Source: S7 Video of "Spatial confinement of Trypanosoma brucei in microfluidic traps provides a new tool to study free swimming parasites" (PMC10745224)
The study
The authors make microfluidic chips (PDMS bonded to a glass coverslip) filled with arrays of small traps, load live T. brucei by hand through an inlet, and film them. T. brucei is a single-celled parasite, about 20-25 µm long, with one flagellum attached along its body. The authors test how trap shape, trap height and parasite motility affect what the cells do in the chip.

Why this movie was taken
It looks at flagellar and body movement of cultured procyclic (insect-stage) parasites at a long-arm V-shaped trap. The text cites it for the parental line 2913, which has no motility knockdown. The design has two 78 µm arms meeting at 44°; the chosen chip height was 6 µm. Single bright-field view, no fluorescent marker; the large V outline is the trap. There is no flow after loading. The printed clock runs from 00:00:00 to 00:05:30 over 23 frames; its units are not labelled (read here as h:min:s, about 15 s per frame). No scale bar.

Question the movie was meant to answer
How do individual parasites move, and how are they positioned and oriented relative to the trap, over time?

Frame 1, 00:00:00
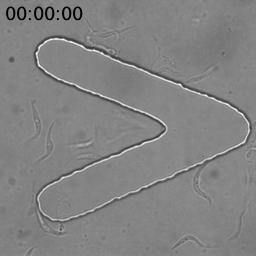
These are procyclic *Trypanosoma brucei*, slender cells held in shape by a corset of microtubules under the membrane. From other work, the single flagellum emerges near the posterior end and runs attached along the body to a free anterior tip. Waves usually travel from tip to base, pulling the cell forward flagellum-first and twisting its body; reversed, base-to-tip waves let it reorient. The experiment asks how these swimmers behave beside a V-shaped PDMS wall in a shallow chamber. With no flow after loading, sustained travel would have to come mainly from the parasites themselves.

The parasites are scattered around the V, with none clearly visible inside its arms, which are probably solid PDMS. Two lie side by side across the mouth of the pocket, and two more lie within it, one of them close to the lower arm. Deeper in, faint streaks converge toward the inner apex: probably further parasites out of focus at another depth, so the V may already hold some cells. Outside, one parasite curves around the lower arm's rounded end, another touches that arm's outer wall with one end, and several cluster along the upper arm. Their bent, tapering bodies fit flagellar beating, but one still frame cannot show motion, swimming direction or whether contact with the wall lasts.

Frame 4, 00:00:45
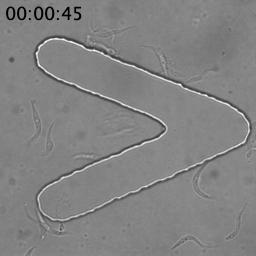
Most of these parasites are flexing in place rather than swimming away. In other work, free procyclic cells make net progress of about 4–5 µm/s along paths traced at roughly 20 µm/s (PMC9536576), enough to leave this view within 45 s. Here the pair at the pocket mouth keep their positions while the inner cell's slender lower end sweeps sideways and then is no longer distinct. The parasite on the lower arm's outer wall swings its free end while its other end stays at the wall, and the arched cell below the trap hardly changes. Adhesion to glass or PDMS, or confinement by the low ceiling, probably holds them against flagellar force.

Two cells reposition more. Along the upper arm, a blurred, coiled parasite extends by 30 s, one end at the wall and a thin end, probably flagellar, bent outward. In the pocket, the brighter parasite tilts toward the apex by 15 s and leaves its place by 30 s, when the blurred shapes nearer the apex look denser. It may have swum in to join them, though its identity is uncertain. Those shapes stay in the inner half of the pocket and lie roughly along it, shifting between frames as beating cells would. Frames 15 s apart cannot resolve individual beats or wave direction.

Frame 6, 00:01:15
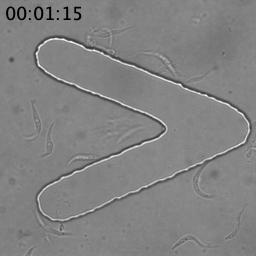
The parasites are still beating without much travel, but one seems to have broken away. At the lower arm's rounded end, two cells overlapped. One of them swings its thin end outward by 1:00 and is gone by 1:15, leaving the parasite that curves along the wall. It probably swam off or out of focus, so contact with the trap need not be permanent.

At the pocket mouth both bodies stay put while their thin lower ends, probably the free flagellar tips, change curvature. The inner cell's tip is distinct again, so its earlier fading was probably movement out of focus. The cell on the pocket side of the lower arm now bends a thin end toward the wall. These patterns suggest that bodies are held while flagella remain active.

Between 1:00 and 1:15, the upper-arm parasite arches and shifts its wall-side end toward the V's point, lying closer to parallel with the wall. Blurred shapes in the pocket keep rearranging, with a curved one now nearer the apex, but none can be tracked as one cell.

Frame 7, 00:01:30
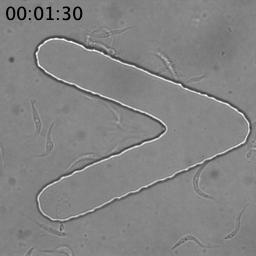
Free swimming and tethered beating are going on side by side. A curved parasite has appeared below the lower arm's rounded end and another slender one at the mouth-side edge of the view, so some cells are moving through the chamber. With no flow, they probably swam in. The lower one could be the cell that left the arm's tip earlier, but a 15 s gap cannot establish that.

At the rounded end itself, the parasite that had wrapped around the wall has peeled off along half its length and lies nearly straight, so its curve was held only while it pressed or stuck there. Inside the pocket, a parasite now lies against the upper arm's inner wall, its tapered end along the wall and its thicker end angled into the pocket. It may have swum in from the mouth or come from the blurred group, which is still there nearer the apex, so cells in the pocket can move and turn.

Elsewhere the bodies mostly stay put. The mouth pair's thin ends change again, the cell on the lower arm's pocket side arches along the wall, and the looped shape outside the upper arm has collapsed toward it. Flagellar force is therefore probably bending these cells more than moving them.

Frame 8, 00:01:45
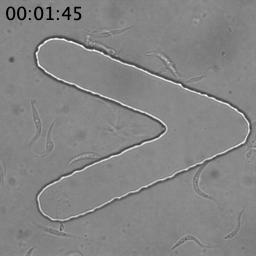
The parasite at the upper arm's inner wall did not stay there, so touching the trap does not by itself hold a cell. Within 15 s its distinct outline has gone, leaving faint streaks that meet mid-pocket. It probably turned away from the wall and partly out of focus, crossing the ends of the cells nearer the apex. Those cells remain as streaks between the crossing and the apex, so several bodies probably overlap here, without showing attachment to one another.

The curved parasite below the lower arm's rounded end has also mostly gone, leaving a faint arc at the edge of view, which fits a free swimmer passing through. The slender cell at the mouth-side edge is still present, a little farther along.

The held cells keep beating: in the mouth pair, the outer cell's thin end now extends and curves below its body, and the upper-arm parasite's outer thin end bends sharply aside. The cell at the rounded end stays straight, clear of the wall along its outer half. The cell on the lower arm's outer wall lets its thin tip swing out a little, while the arched cell below the trap barely changes, so activity differs between neighbours, or their beats fall between frames.

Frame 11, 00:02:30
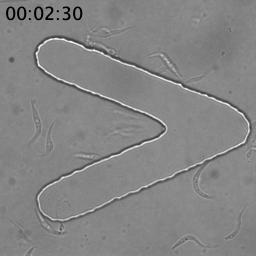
One parasite is now travelling, slowly, while its neighbours stay held. The slender cell at the mouth-side edge appears farther along in each frame, moving toward the lower arm's rounded end. If it is one cell, it covers about a body length in 45 s, roughly 0.5 µm/s and well below typical procyclic swimming speeds. Its smooth, even-paced path argues against frequent turning; drag on the glass, weak beating or slow residual drift could all explain the pace.

At the rounded end, the straight parasite swings its outer half back between 2:00 and 2:15 and again lies bent around the wall, where it remains at 2:30. Its flexible body follows the curve, but pushing into the wall and adhesion would look alike. The cell on the lower arm's pocket side repeatedly arches and straightens about an end that stays at the wall, strengthening the case for a local anchor.

In the pocket, a parasite stands across the space at 2:00, then is no longer distinct. Behind it, the blurred bodies keep to the inner half of the pocket and lie along it, fanning back from the apex at 2:15 and 2:30. The converging walls probably keep them there and align them, although their swimming direction is unresolved.

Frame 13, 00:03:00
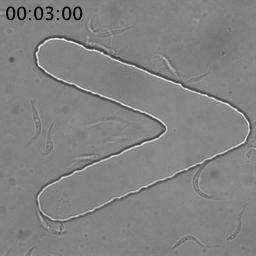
The parasites in the inner pocket keep bending but stay there: streaks occupy the half nearest the apex at both 2:45 and 3:00. A long, faint body bows one way along the pocket at 2:45, and a similar shape arches the opposite way at 3:00, while a second streak stays near the lower arm's wall. If the bowed shape is one cell, the reversal fits a flagellar wave flexing the whole body; two crossing cells remain possible. The neat fan of 2:30 has loosened, yet the bodies still lie mostly along the pocket, so the walls probably limit how far they can turn without holding them still.

The slender traveller passes the lower arm without being caught. At 2:45 a similar cell lies farther along, below the rounded end, and by 3:00 it is no longer distinct. It probably swam out of view or focus.

Held cells remain active: above the upper arm, one cell's thin end now bends sharply away from the wall, and the mouth pair's inner cell hooks its lower end while its body stays put. The cells at the rounded end and on the lower arm's outer wall barely change.

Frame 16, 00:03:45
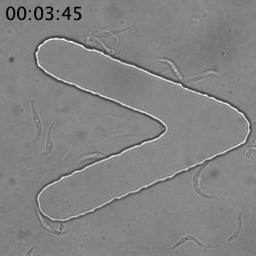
One parasite now seems to be working its way out of the pocket while others stay behind near the apex. A slender body slants away from the upper arm's inner wall at 3:15, lies across the lower side of the pocket at 3:30, and by 3:45 only a faint streak remains nearer the mouth. If these are one cell, it reoriented between frames and advanced by roughly half a body length per 15 s, slow net progress that fits frequent turning. At 3:15 and 3:30 at least two other streaks lie deeper, along the pocket, separate from this body, and fainter ones persist at 3:45. Cells nearer the mouth may therefore come and go while those between the converging walls remain.

Anchored cells still generate force. Outside the upper arm, two parasites meet the wall almost at one point: one arches its outer end over progressively, and the other bends its free end at 3:45. In the cluster farther along that arm, a body that had lain against the wall pivots away by 3:45, keeping one end near the wall. The cell on the lower arm's pocket side arches again. The mouth pair and most outer cells barely move, so holding outlasts several minutes.

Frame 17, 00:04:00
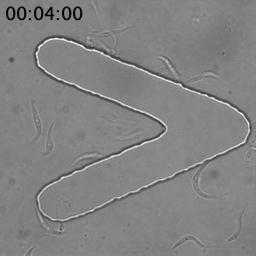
The parasite outside the upper arm straightens while its wall-side end stays put, so the arching that built up earlier was reversible bending, not a step toward detachment. Its outer end, folded over at 3:45, is now only slightly hooked, and its thin tip has probably tilted out of focus. The neighbour meeting the wall beside it keeps a bent free end. An anchored body flexed by its flagellum and springing back through its elastic microtubule corset would look like this, though frames 15 s apart cannot separate active beating from recoil.

In the pocket, the streak near the mouth is gone and several curved streaks now lie nearer the apex. The suggested escape is therefore unconfirmed: that cell may have left, lost focus or turned back. The cell on the lower arm's pocket side arches more fully, its thin end curving toward the wall. A slender parasite appears beyond the upper arm, probably a swimmer arriving, while the mouth pair barely changes.

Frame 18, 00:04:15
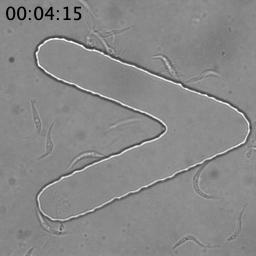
The anchored parasite outside the upper arm is bending again: its outer end, almost straight at 4:00, now folds sharply aside. Straightening followed by renewed bending favours continued flagellar beating over elastic recoil alone. Its wall-side end also looks rounded and slightly back from the wall, so the hold may be a loose pivot or lie on the glass rather than the PDMS, though tilt could produce the same view.

In the pocket, the crossing streaks give way to one clearer arched body near the upper arm's inner wall, with a fainter streak beside it. A cell has probably rolled or risen toward focus, still short of the apex.

The newcomer beyond the upper arm now stretches to the cells clustered there, and one of those straightens toward the wall. Whether they touch or merely overlap is unclear. At the mouth, the inner cell's thin end swings outward and the outer cell's fades, while both bodies stay held.

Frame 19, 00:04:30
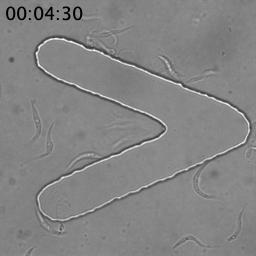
The newcomer beyond the upper arm is not attached to the cells clustered there: within 15 s its long body no longer reaches them, and a short, faint streak now lies clear of the group, partly beside the printed clock. This is probably the same parasite swung round and slightly out of focus, so its apparent contact was brief or just overlap. One clustered cell loses its straight, distinct outline beside a persistent loop, which fits a body tilting in place.

At the mouth, both held parasites now extend thin ends away from the apex, the inner one's reaching much farther out. If these are the free flagellar tips, tip-to-base waves should pull the cells out of the pocket, yet neither body moves, so the hold still exceeds that force.

In the pocket, the arched body gives way to faint streaks mid-pocket and another beside the lower arm's wall, fanning back from the apex. Cells there are probably rolling or changing depth as they beat, without leaving the inner half of the pocket. Outside the upper arm, the anchored parasite's folded end is no longer distinct, through unbending or tilting out of focus.

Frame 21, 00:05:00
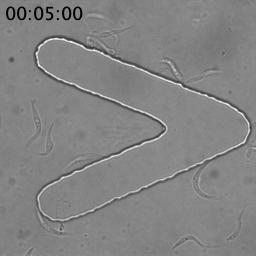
The held parasites keep flexing, and none has been freed. Outside the upper arm, the anchored cell folds its outer end over sharply at 4:45, then partly unfolds by 5:00. This third visible bend strengthens the case for continuing flagellar beating. At the mouth, the inner cell's long thin end swings sideways and then shortens to a small hook, probably by curling or tilting out of focus, while the outer cell's end sweeps outward. Both bodies stay in place.

In the pocket, the separate streaks give way at 4:45 to one long arched body curving toward the lower arm. By 5:00 this body is no longer distinct, but very faint lines still fan back from the apex, so cells probably remain there at another depth. The cell on the lower arm's pocket side also fades without moving away; its neighbours stay sharp, so it has probably tilted or changed depth.

Beyond the upper arm, the newcomer's streak becomes a wavy body at 4:45 and a clearer arc by 5:00, close to where it lay before. It is beating near the clustered cells without being pressed against the wall.

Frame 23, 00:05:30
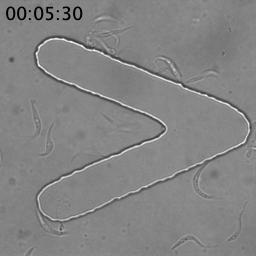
The movie ends with most parasites held but still beating, and with several still moving in the inner half of the pocket. Outside the upper arm, the anchored cell straightens by 5:15, then curls its outer end into a broad hook by 5:30, repeating its bending about the same wall-side end. The newcomer beyond that arm reverses its curvature and then bows back without leaving, so it is probably flexing nearby.

At the mouth, the outer cell's thin end sweeps aside and fades while both bodies hold position. In the pocket, faint lines fan back from the apex at 5:15, and a short slanted streak lies a little farther out at 5:30, so cells there keep turning or changing depth. The cell on the lower arm's pocket side fades further while neighbours stay sharp, which fits its own tilting.

Two kinds of holding now seem likely. Cells on the glass and outer walls keep fixed positions, as adhesion or tight confinement would produce. The inner-pocket group keeps rearranging yet has been present within about a body length of the apex in every frame, as expected if the converging walls retain active swimmers.

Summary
Each *T. brucei* cell is propelled by a flagellum attached along its flexible, microtubule-supported body. In other work, tip-to-base waves pull it forward and reversed waves reorient it. Here most parasites beat without travelling. Those on the glass and outer walls are probably held by adhesion, or by the low ceiling. The mouth pair keeps its place from 0:00 to 5:30 while its thin ends repeatedly change curvature. Outside the upper arm, a blurred, coiled cell extends by 0:30, then bends about its wall-side end, folding and straightening repeatedly between 3:15 and 5:30.

In the inner half of the pocket, a group of blurred parasites stays within about a body length of the apex throughout, lying mostly along the pocket and rearranging in every frame. A few other cells move. One disappears from the lower arm's rounded end by 1:15, a probable swimmer appears below it at 1:30, and another advances past it from 1:30 to 2:45 at roughly 0.5 µm/s. A long body appears beyond the upper arm around 4:00 and probably stays. Nearer the pocket mouth, one cell may join the inner group by 0:30 and another may leave at 3:15–3:45, both unconfirmed.

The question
Partly answered. Most parasites stay where they began, on both sides of the V and away from it, and move mainly by bending; compare 0:00, 1:30, 3:00, 4:15 and 5:30. Orientations vary outside: one cell wraps around the rounded end, peels straight at 1:30–2:00 and wraps again by 2:15, others meet walls end-on, and the mouth pair lies across the opening. Inside, the apical group fans back from the apex and lies within about 30° of the pocket's axis in most frames; a cell crossing it disturbs this at 1:30–1:45. This group fits retention of active swimmers by the converging walls, as in the companion movies of parasites trapped in the corner of the V. How these cells arrived is not shown, and one cell meets the upper inner wall at 1:30 but leaves it by 1:45, so contact alone need not hold a cell. Frames 15 s apart and cells at different depths leave wave direction, cell number, swimming direction and many identities unresolved.

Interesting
1. Two kinds of holding may coexist. The arched parasite below the trap hardly moves despite touching no V wall, so glass adhesion or vertical confinement may hold cells, whereas the apical group stays localized while moving constantly. The contrast is clear; the causes are uncertain. Comparing coated and uncoated glass at several chip heights, with and without a V, would separate these.

2. Activity differs between neighbours. The cell on the lower arm's outer wall swings its tip until 0:45 and again slightly around 1:45–2:00, then keeps nearly one curve from 2:30 to 5:30, while the upper-arm cell keeps bending. It could be jammed, stuck along its length or losing viability. I am fairly sure of the difference, though missed beats could exaggerate it. High-speed imaging with a viability dye would test this.

3. Two cells outside the upper arm meet the wall almost at one point, outer ends free. They may share a sticky site. Late-dividing daughters are less likely: in procyclic cells the last bridge usually joins the posterior end of the old-flagellum daughter to the side of the other, while joining end to end is typical of bloodstream forms (PMC4159584). Confidence is low because the early coiled view hides any link. DNA staining, a flagellar marker and longer imaging could decide.

